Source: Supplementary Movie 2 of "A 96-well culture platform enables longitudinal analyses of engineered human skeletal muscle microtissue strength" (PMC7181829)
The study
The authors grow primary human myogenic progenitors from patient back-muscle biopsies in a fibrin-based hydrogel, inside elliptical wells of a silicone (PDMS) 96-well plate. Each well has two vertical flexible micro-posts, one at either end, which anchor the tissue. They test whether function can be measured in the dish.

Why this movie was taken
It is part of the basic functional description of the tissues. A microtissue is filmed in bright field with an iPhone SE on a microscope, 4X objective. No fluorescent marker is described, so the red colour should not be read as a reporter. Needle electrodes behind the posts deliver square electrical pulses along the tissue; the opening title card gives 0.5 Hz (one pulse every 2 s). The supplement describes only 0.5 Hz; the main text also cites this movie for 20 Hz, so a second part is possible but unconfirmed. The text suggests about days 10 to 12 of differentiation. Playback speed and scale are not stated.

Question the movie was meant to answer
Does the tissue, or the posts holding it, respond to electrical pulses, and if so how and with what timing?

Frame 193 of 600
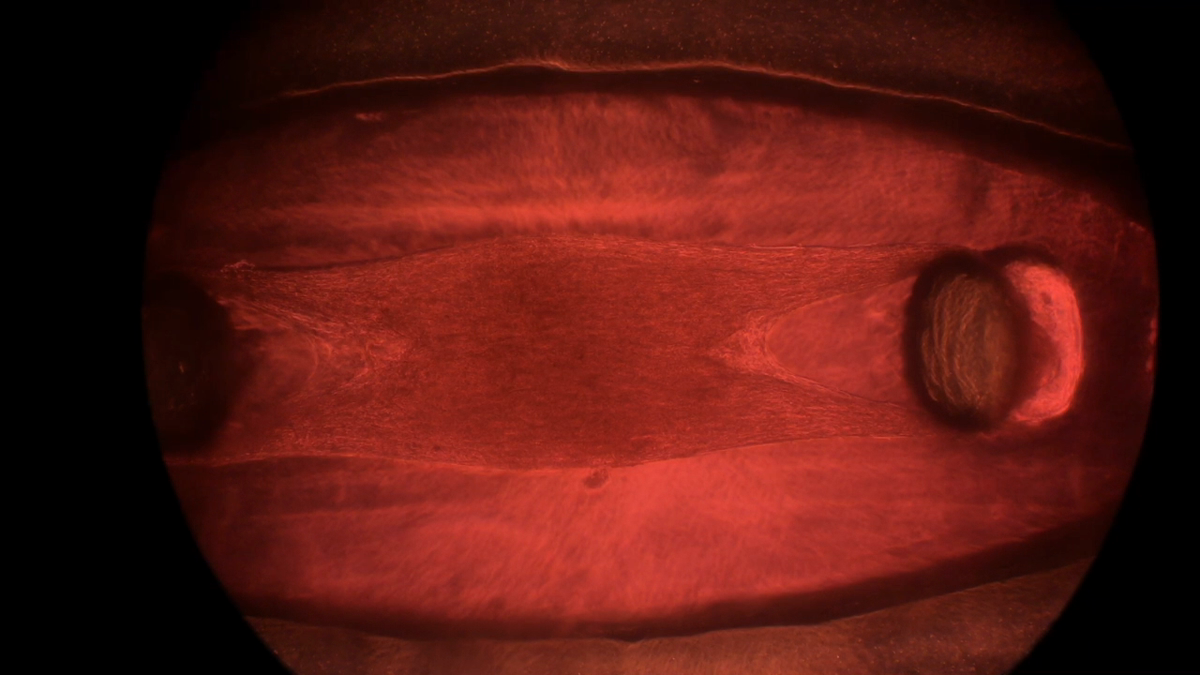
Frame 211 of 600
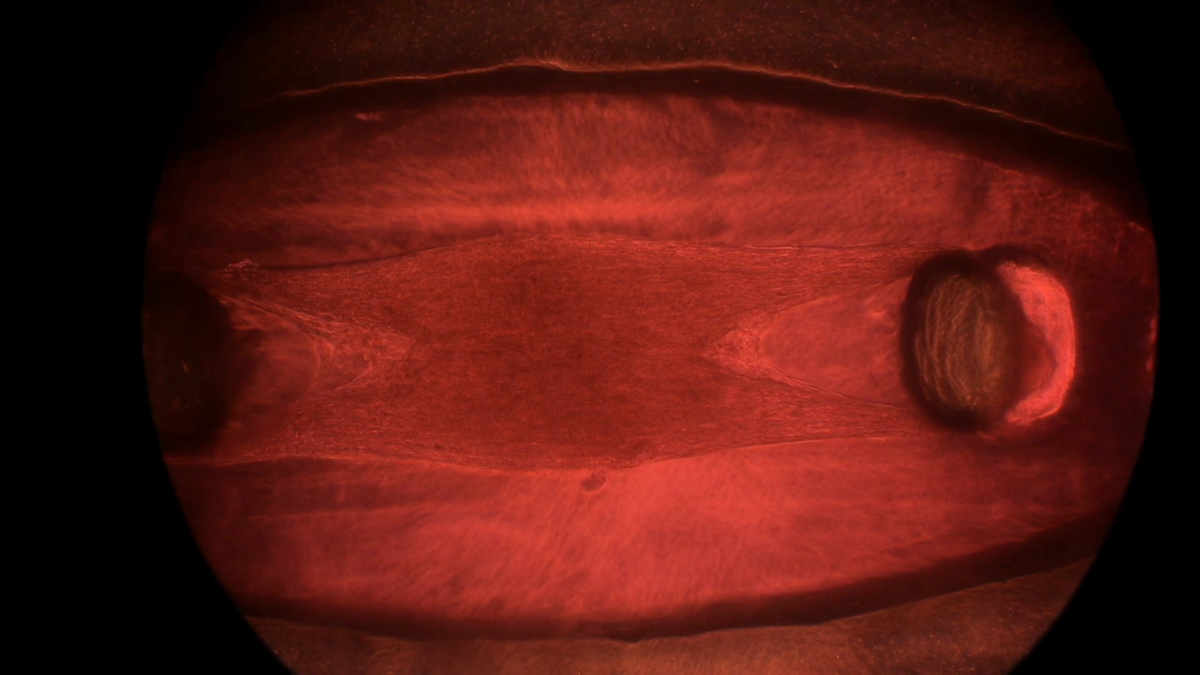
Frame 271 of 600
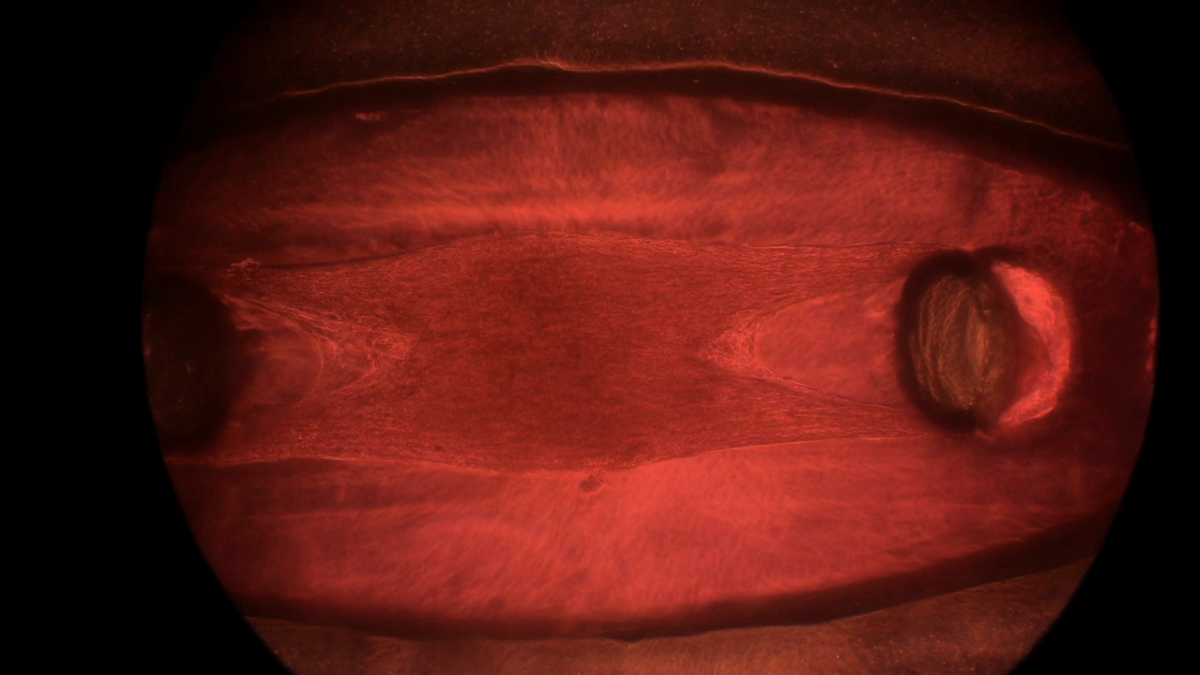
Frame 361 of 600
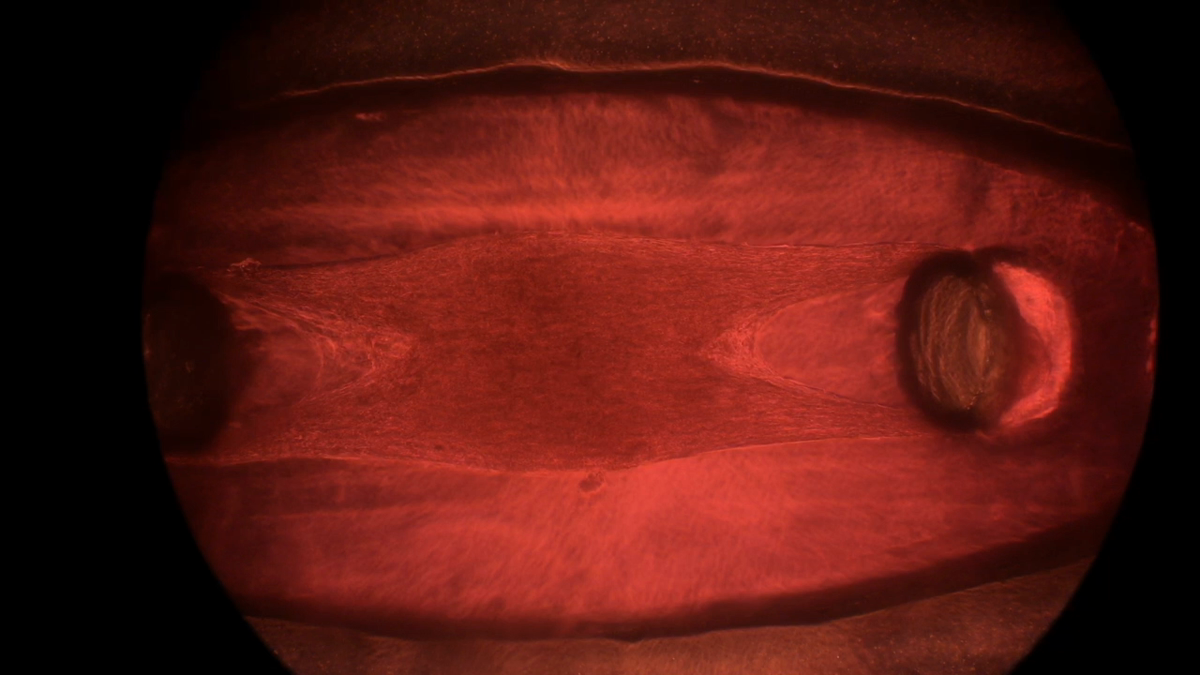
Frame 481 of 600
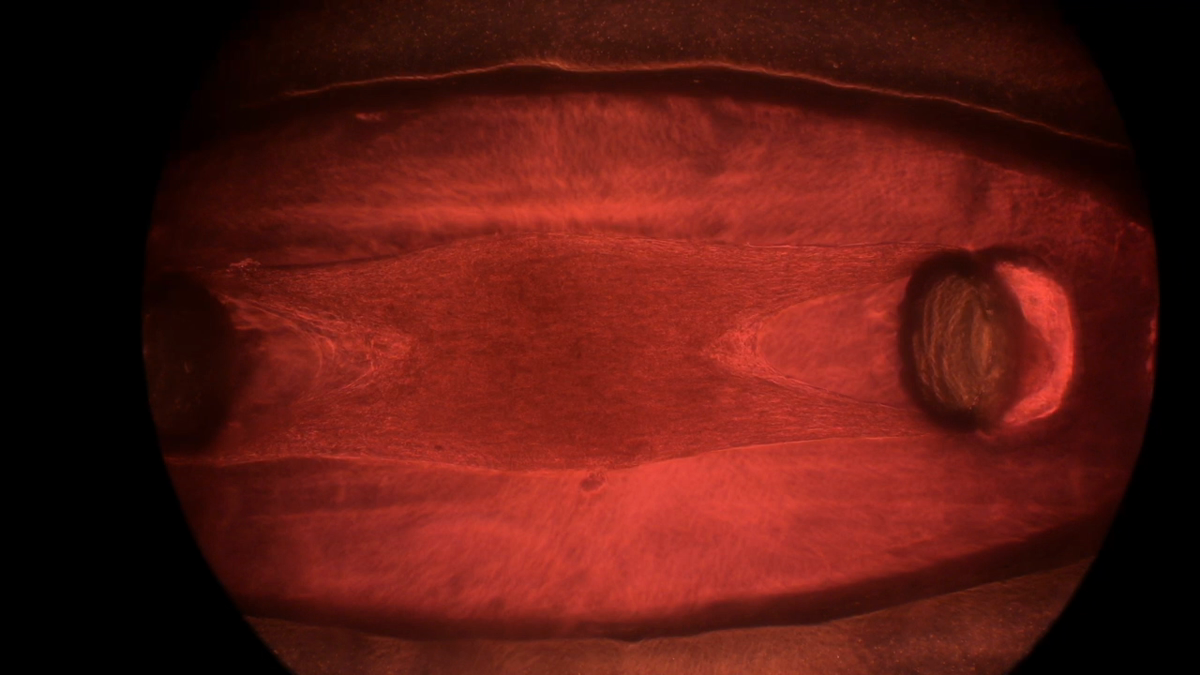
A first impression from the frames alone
Each nominal twitch is a locked doublet whose gap is about one fifth of the stimulus cycle. Seen: in each of the first five contractions the muscle pulls sharply, plateaus, then pulls sharply again about 12 frames later, within a 60-frame cycle. The sampled frames agree: the post is only part-way in at 211 and 335, and farther in at 236, 286, 401 and 467. Inference: the gap is about 20 per cent of the period, so a square wave held on for one fifth of each cycle (0.4 s at 0.5 Hz) would place the two pulls at its rising and falling edges. Established: long field pulses can excite muscle at both make and break. If this holds, the plotted 'twitch' is two summed responses, and make and break may first recruit myotubes near opposite electrodes. The cause is unproven, since no pulse is visible.

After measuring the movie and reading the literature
Each muscle "twitch" is really two pulls
In this one filmed lab-grown human muscle, five of six contractions labelled as simple twitches are two separate pulls 12 frames apart in a 60-frame cycle, which matches the start and end of a pulse that the Methods say lasts one fifth of each cycle, although the pulse itself was not recorded with the movie.

What could not be tested comes first: no voltage was recorded with this movie, and no file varies pulse width or polarity. The double pull is measured; its cause is inferred, in one tissue.

The muscle does not simply twitch once per stimulus. Tracking the fork beside the visible post gives six contractions 60 frames apart, starting at frames 202 to 502. In five of six, the tissue shortens, nearly stops, then shortens again as sharply, 12 frames after the first pull. Rest noise is 0.04 px, each pull is about 6 px, and the walls are still. In cycles two to five the second pull is 48-52% of the movement; in the first it is 65%. The sixth contraction has only one pull.

The first reader guessed that a pulse held on for a fifth of the cycle would put the pulls at its two edges. The Methods state exactly that: square pulses, 20% duty cycle, 0.5 Hz. The gap matches in five of five second pulls, independent of playback speed. The stop between pulls argues against continuous firing, and the sixth contraction, a single case, argues against an automatic echo. It also lacks the second edge response that a completed pulse should give; I assume stimulation was stopped, which is not shown. I put excitation near both edges at about 90%.

The kind of edge response is open. It may be make and break, or, if the oscilloscope wave is centred on zero as its photograph suggests, two makes of opposite polarity.

Do the edges recruit different fibres? At pull onset the still point is x = 463-473 in six of six first pulls and 491-497 in five of five second pulls. Against this, cycle one's first pull drifts to 490 within frames, strain ratios overlap, cycle one's left strain runs the other way, and the still point also drifts within single tetanic rises in Movie S3. This remains plausible, not shown.

None of four other opened movies gives a clear repeat: calcium sampling is too coarse, 20 Hz edges cannot be separated, and the spontaneous movie is uninformative.

In the passages and figures read, the paper calls these twitches; it plots post traces only at 20 Hz and 0.5 Hz calcium too coarsely to show two steps. Closing and opening contractions of muscle are old knowledge, and a later paper on this platform uses 80 ms pulses. This is a new case of a known kind, with practical value: here the size of a "twitch" probably depends on pulse width.

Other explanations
1. Two "makes" of opposite polarity rather than current-off "break" (a sub-version of the main reading, about 50%). For: in the oscilloscope photograph (Suppl. Fig. 6b) the left-hand marker, which I take as channel zero, sits midway up a trace about 5 V tall, suggesting +/-2.5 V. Against: marker reading is inference; the photo shows about 1 Hz on the bench, not this recording. Discharge of polarised electrodes is a further variant.
2. Repeated firing or sustained response during the pulse (about 5%). Against: speed falls to about zero before the second pull in 5 of 5, and there is exactly one extra pull, always at 12 frames.
3. Intrinsic delayed second response or a locked spontaneous contraction (about 4%). Against: cycle 6 lacks it after a similar first pull (1 case), and the gap equals the stated duty cycle.
4. Mechanical slip or post rebound (about 1%). Against: both halves of the band shorten again with sharp onset.
5. Editing, dropped frames or drift (<1%). Against: no duplicate frames, still walls.

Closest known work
Nearest in kind, opened: PMC5202051 (1909, passages): a steady current gives muscle a single "closure contraction", then quiet, then an "opening contraction". Left as new: only that a doublet of this sort appears in an engineered human microtissue movie labelled as a twitch, and makes up about half its movement.
Nearest in system, opened: PMC12882220 (2025, same platform, passages): twitch at 0.5 Hz, 5 V, 80 ms, said to give peak twitch from prior work; first and second contractions often irregular and excluded. Pulse width differs from 400 ms; no doublet in passages read.
PMC5366349 (opened, passages): modelled make and break excitation in heart, break at early diastolic intervals and generally above 5 V/cm; cardiac and computational.
PMC9126583 (opened by keyword only): review of contractile force assays; no match for "duty cycle", "pulse width" or "pulse duration".
Not opened: PMC11464147, PMC12487923, PMC3534077 (listings only).

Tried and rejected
- Phase correlation locked to the static background in most regions; replaced by template matching.
- Post-face amplitudes rejected: template slips by about 5 px.
- Calcium movies folded on the stimulus period: too coarse, amplitude changes between cycles; weak S9 shoulder only.
- S3 as a negative control: smooth, but 20 Hz edges unresolvable.
- S3 as a control for the spatial shift: the still point drifts there too, which went against opposite-end recruitment.
- Left/right strain as evidence for different recruitment: ranges overlap and cycle 1 goes the other way.
- S1 local motion: uninformative for a 12-frame gap.
- Still point in the lowest row (y = 475) unreliable, disregarded.

